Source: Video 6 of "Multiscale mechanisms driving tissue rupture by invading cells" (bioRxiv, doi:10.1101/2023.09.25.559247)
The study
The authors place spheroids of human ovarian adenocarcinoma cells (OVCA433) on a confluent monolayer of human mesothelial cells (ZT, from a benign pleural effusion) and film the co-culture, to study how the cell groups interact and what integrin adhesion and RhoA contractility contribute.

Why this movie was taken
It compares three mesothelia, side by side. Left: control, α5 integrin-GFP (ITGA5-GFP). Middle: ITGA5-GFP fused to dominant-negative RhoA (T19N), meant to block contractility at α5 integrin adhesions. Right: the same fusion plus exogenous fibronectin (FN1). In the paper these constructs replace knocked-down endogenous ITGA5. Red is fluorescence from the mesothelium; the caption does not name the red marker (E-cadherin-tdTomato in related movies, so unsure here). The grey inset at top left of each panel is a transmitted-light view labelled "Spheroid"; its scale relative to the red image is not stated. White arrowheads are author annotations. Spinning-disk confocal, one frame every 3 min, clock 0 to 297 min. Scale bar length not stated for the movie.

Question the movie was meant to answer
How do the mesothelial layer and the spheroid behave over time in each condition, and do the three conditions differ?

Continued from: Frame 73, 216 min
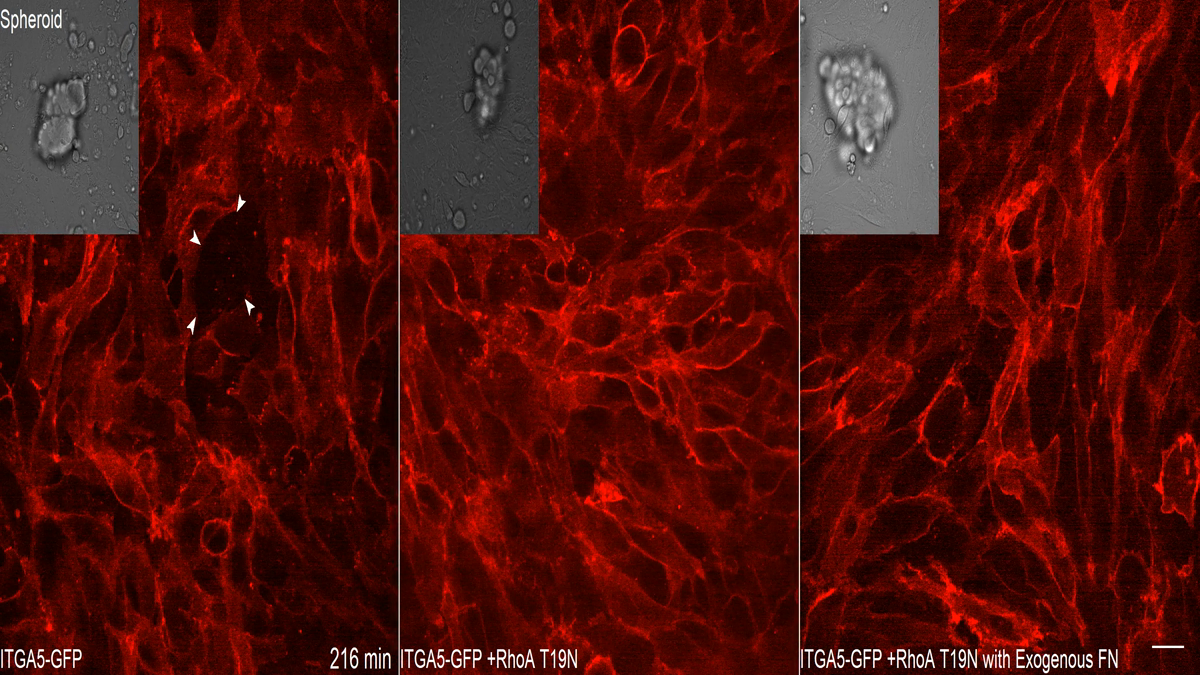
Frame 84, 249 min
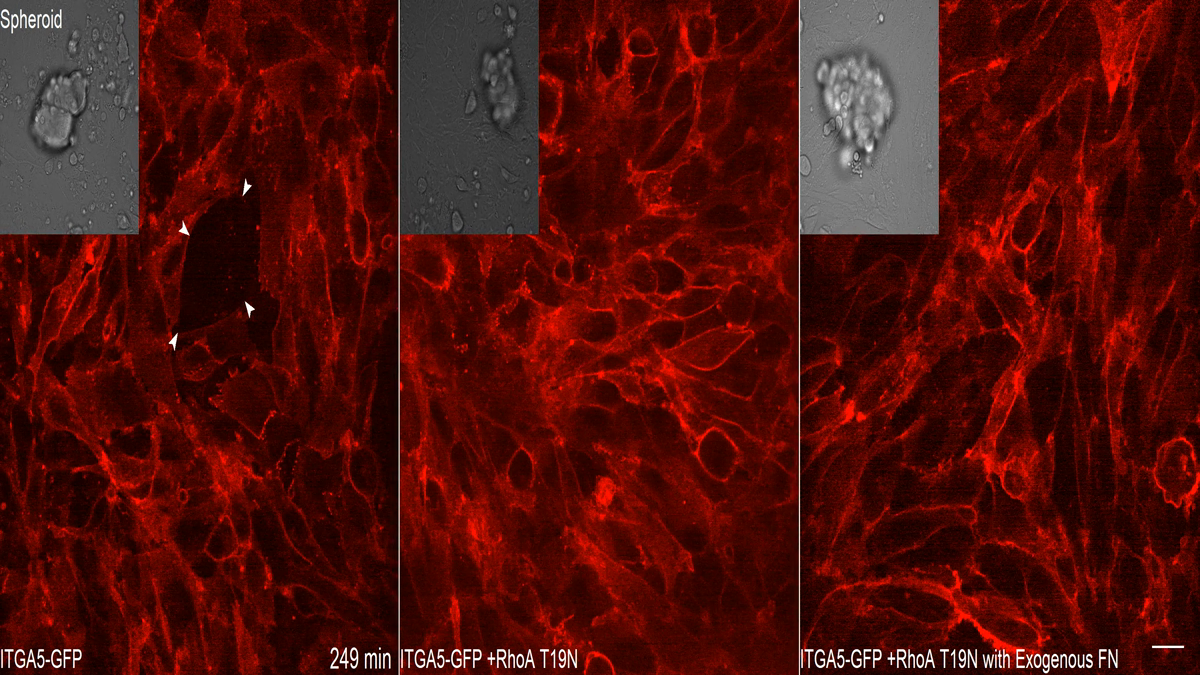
The control mesothelium is now widening its hole while closing smaller openings around it, so opening and resealing go on side by side. The hole grows mostly as its smooth rim bows outward, away from the ragged-edged neighbour across it, and its lower border straightens along the bridging cell. In contrast, the slit behind the narrow strip shrinks by about 228 min, and the strip looks broader, so its thinning was not permanent. Below, a fan-shaped cell spreads a toothed front into the enlarged pocket by about 234 min, leaving a crescent. That fits Rac-driven protrusion filling the small space, while the long smooth rim probably stays under actomyosin tension. A second opening, equally dark and smooth-edged, widens at the edge of the field, well away from the spheroid in view.

Above the main hole, the control spheroid's smaller lobe loses its round, bright-rimmed outline and broadens by 249 min, so tumour cells there are probably beginning to flatten into the opening. T19N cells keep exchanging outlines; a smooth ring and a teardrop are clear by 249 min, without a comparable lasting hole, and their spheroid drifts on. With fibronectin, cells stay mostly connected, while the beaded polygon loses its bright outline and becomes broad and dim.

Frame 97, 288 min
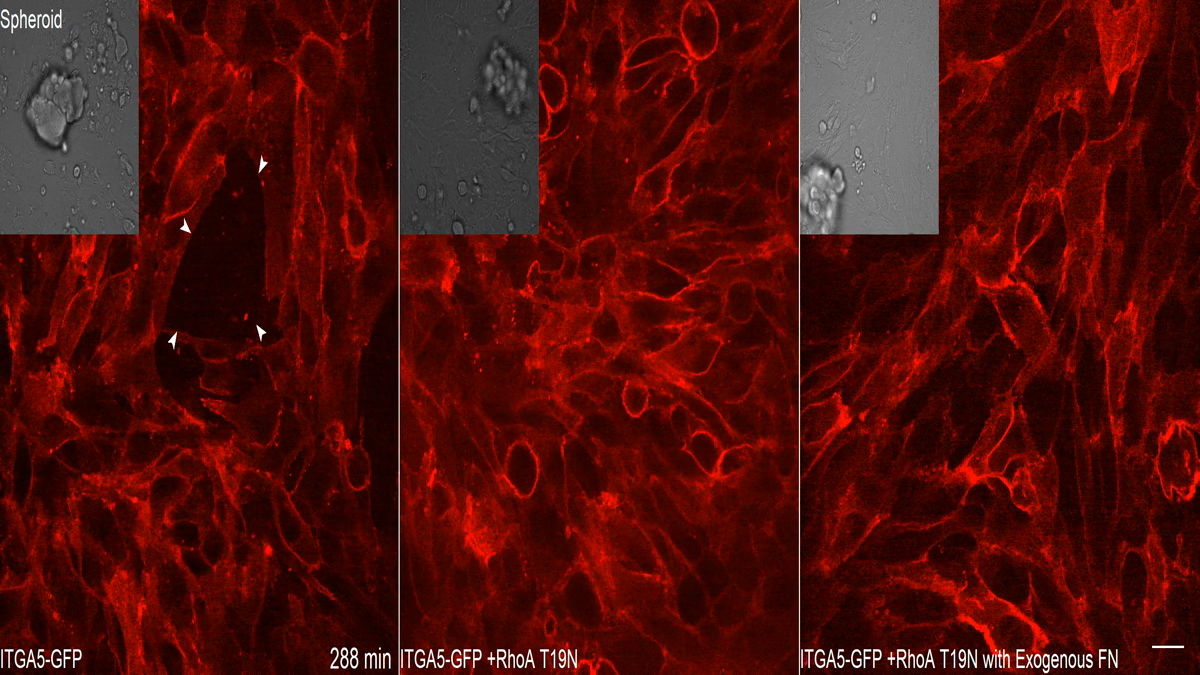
The control mesothelium is still losing ground at its main hole, and the repair beside it has reversed. The hole grows upward and toward its lower corner, becoming roughly triangular as the smooth rim bows out, and covers about 5% of the field. The once-ragged opposite edge becomes straighter by about 282 min, suggesting that both borders may now be under tension, though cells crawling apart remains possible. Below, the fan-shaped cell loses its toothed front by about 261 min and narrows to a wedge, so the pocket reopens. A neighbour still spans the space between pocket and hole, but its body thins into narrow bands. The second opening at the field edge keeps widening too.

The control spheroid's smaller lobe, largely within the main hole, broadens further with an irregular outline while the larger lobe stays rounded, so tumour cells are probably spreading where mesothelium has withdrawn. T19N cells trade their teardrop for branching edges while smooth rings, most likely rounded cells, appear or enlarge; no comparable hole persists. Cells given fibronectin stay mostly connected, with a narrow slit beside one bright cell. Their spheroid slides away abruptly at about 252 to 258 min and soon lies mostly outside the field, which suggests weak anchorage.

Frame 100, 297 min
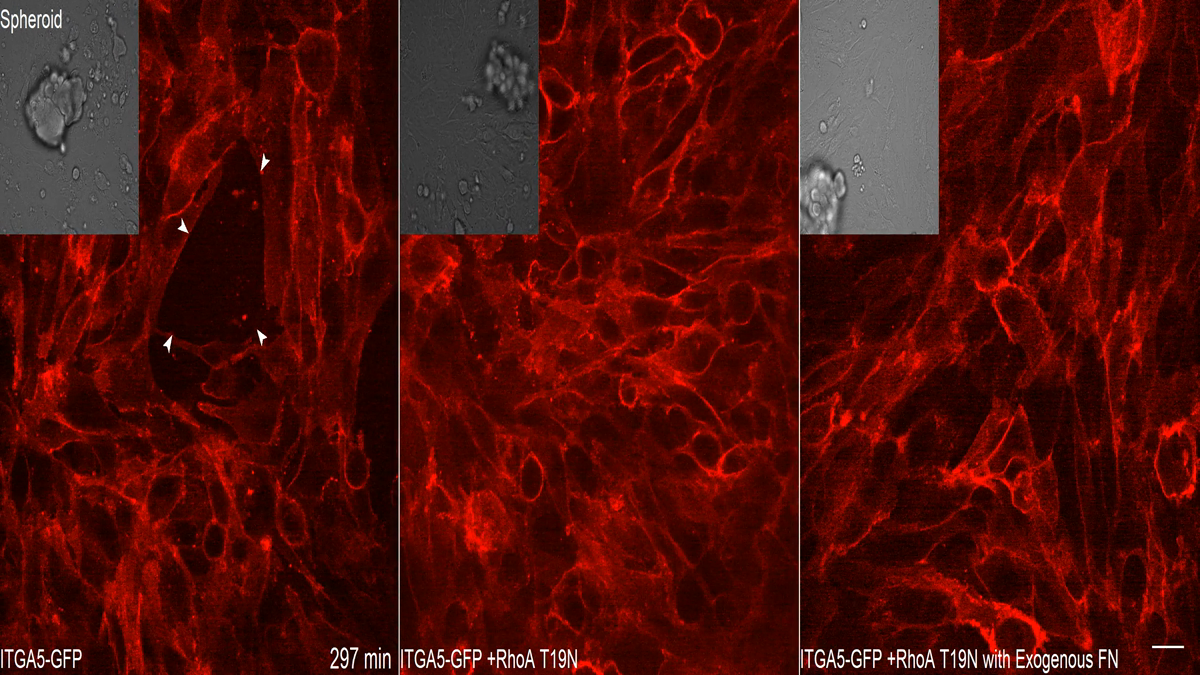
The control mesothelium ends the movie with its hole open and the bridge below it failing. The cell spanning the hole and the lower pocket thins from bands into slender, branching strands, with a new small space inside it by about 294 min. The pocket enlarges toward its outer side as the hole's lower corner shifts the same way and its apex creeps upward. Strands that stay attached while the cell body withdraws fit adhesions yielding under actomyosin pull, though crawling apart could contribute. The spheroid's smaller lobe remains broad over the hole.

T19N cells still reshape within minutes: a large ring narrows, a smaller one shrinks, and an upper one becomes indented. Cells given fibronectin remain mostly connected, and the spheroids barely change over these last minutes.

Over nearly five hours, only the control keeps large, growing openings: the marked hole, which began beneath the spheroid, and a second at the field edge away from it. This fits α5-associated RhoA contractility helping to open the layer, and added fibronectin does not restore opening here. However, this is one field per condition without force measurements, and the second opening shows that the visible spheroid need not sit over every break.

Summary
The mesothelium is a crawling, overlapping cell sheet whose continuity probably depends on the balance between contractile pull, adhesion and edge protrusion. At 0 min all three layers were largely continuous; by 54 min their cells were elongating and sliding past one another, fastest in the control. In the control, a small gap became distinct at about 90 to 96 min beneath a rounded tumour cell in the spheroid's smaller lobe, and was still widening at 129 min. It rounded into a smooth-edged hole by about 144 min, lengthened by 216 min, and was roughly triangular and about 5% of the field at 297 min. This fits actomyosin tension along the bordering cells outpacing repair, though crawling apart could contribute. A second opening widened at the field edge from about 237 min. T19N cells kept rounding, narrowing and branching, more slowly than the control, but kept no comparable hole, so α5-targeted RhoA block did not stop remodelling. Cells given fibronectin stayed mostly connected. Late on, the control spheroid's smaller lobe broadened over the hole, probably as tumour cells flattened into it; the T19N spheroid drifted over its closed layer, and the fibronectin spheroid slid away at about 252 to 258 min.

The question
The movie answers this in good part. The layers differ: only the control kept large, growing openings (129, 216 and 297 min), while both T19N layers stayed mostly continuous. The inset shows the same field, so the control's main hole can be placed beneath its spheroid, and the closed T19N layer beneath its own. This supports a role for RhoA activity at α5 adhesions in opening the layer, and added fibronectin did not restore opening. Spheroid behaviour differs too: the control's smaller lobe broadens where the layer opens, while the other two move about without spreading. In the companion Video 5, two further control layers open, while layers lacking FN1 or α5 integrin and another T19N layer do not by 201 min; its α5-GFP control is this same recording, so it is not an independent repeat. Limits remain: one field per condition, unequal starting layers and no force measurement. The second opening, away from the visible spheroid, means the movie cannot prove that contact with that spheroid triggers every break.

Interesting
1. The control's main hole grows while a smaller pocket beside it partly fills by about 234 min, then reopens by about 261 min. Openings may need a critical size to escape resealing. Confidence is low to moderate. Laser-ablating holes of graded size, with and without ROCK inhibition, would test this.

2. The hole's rim changes from ragged to smooth, and the once-ragged opposite edge straightens by about 282 min. The bordering cells may assemble contractile actin cables, or simply be stretched passively. Confidence is moderate for the shape change and low for the cause. Live myosin II and F-actin imaging, with laser cuts to measure rim recoil, would separate these.

3. The hole opens under one rounded tumour cell, and that lobe broadens over it from about 249 min. Tumour cells may pull the layer open locally and then spread on exposed matrix, or merely settle into a gap the mesothelium opened itself, as the second opening suggests it can. Confidence is moderate for the position and low to moderate for spreading. Labelled tumour membranes, height-resolved imaging and layers without spheroids would test this.

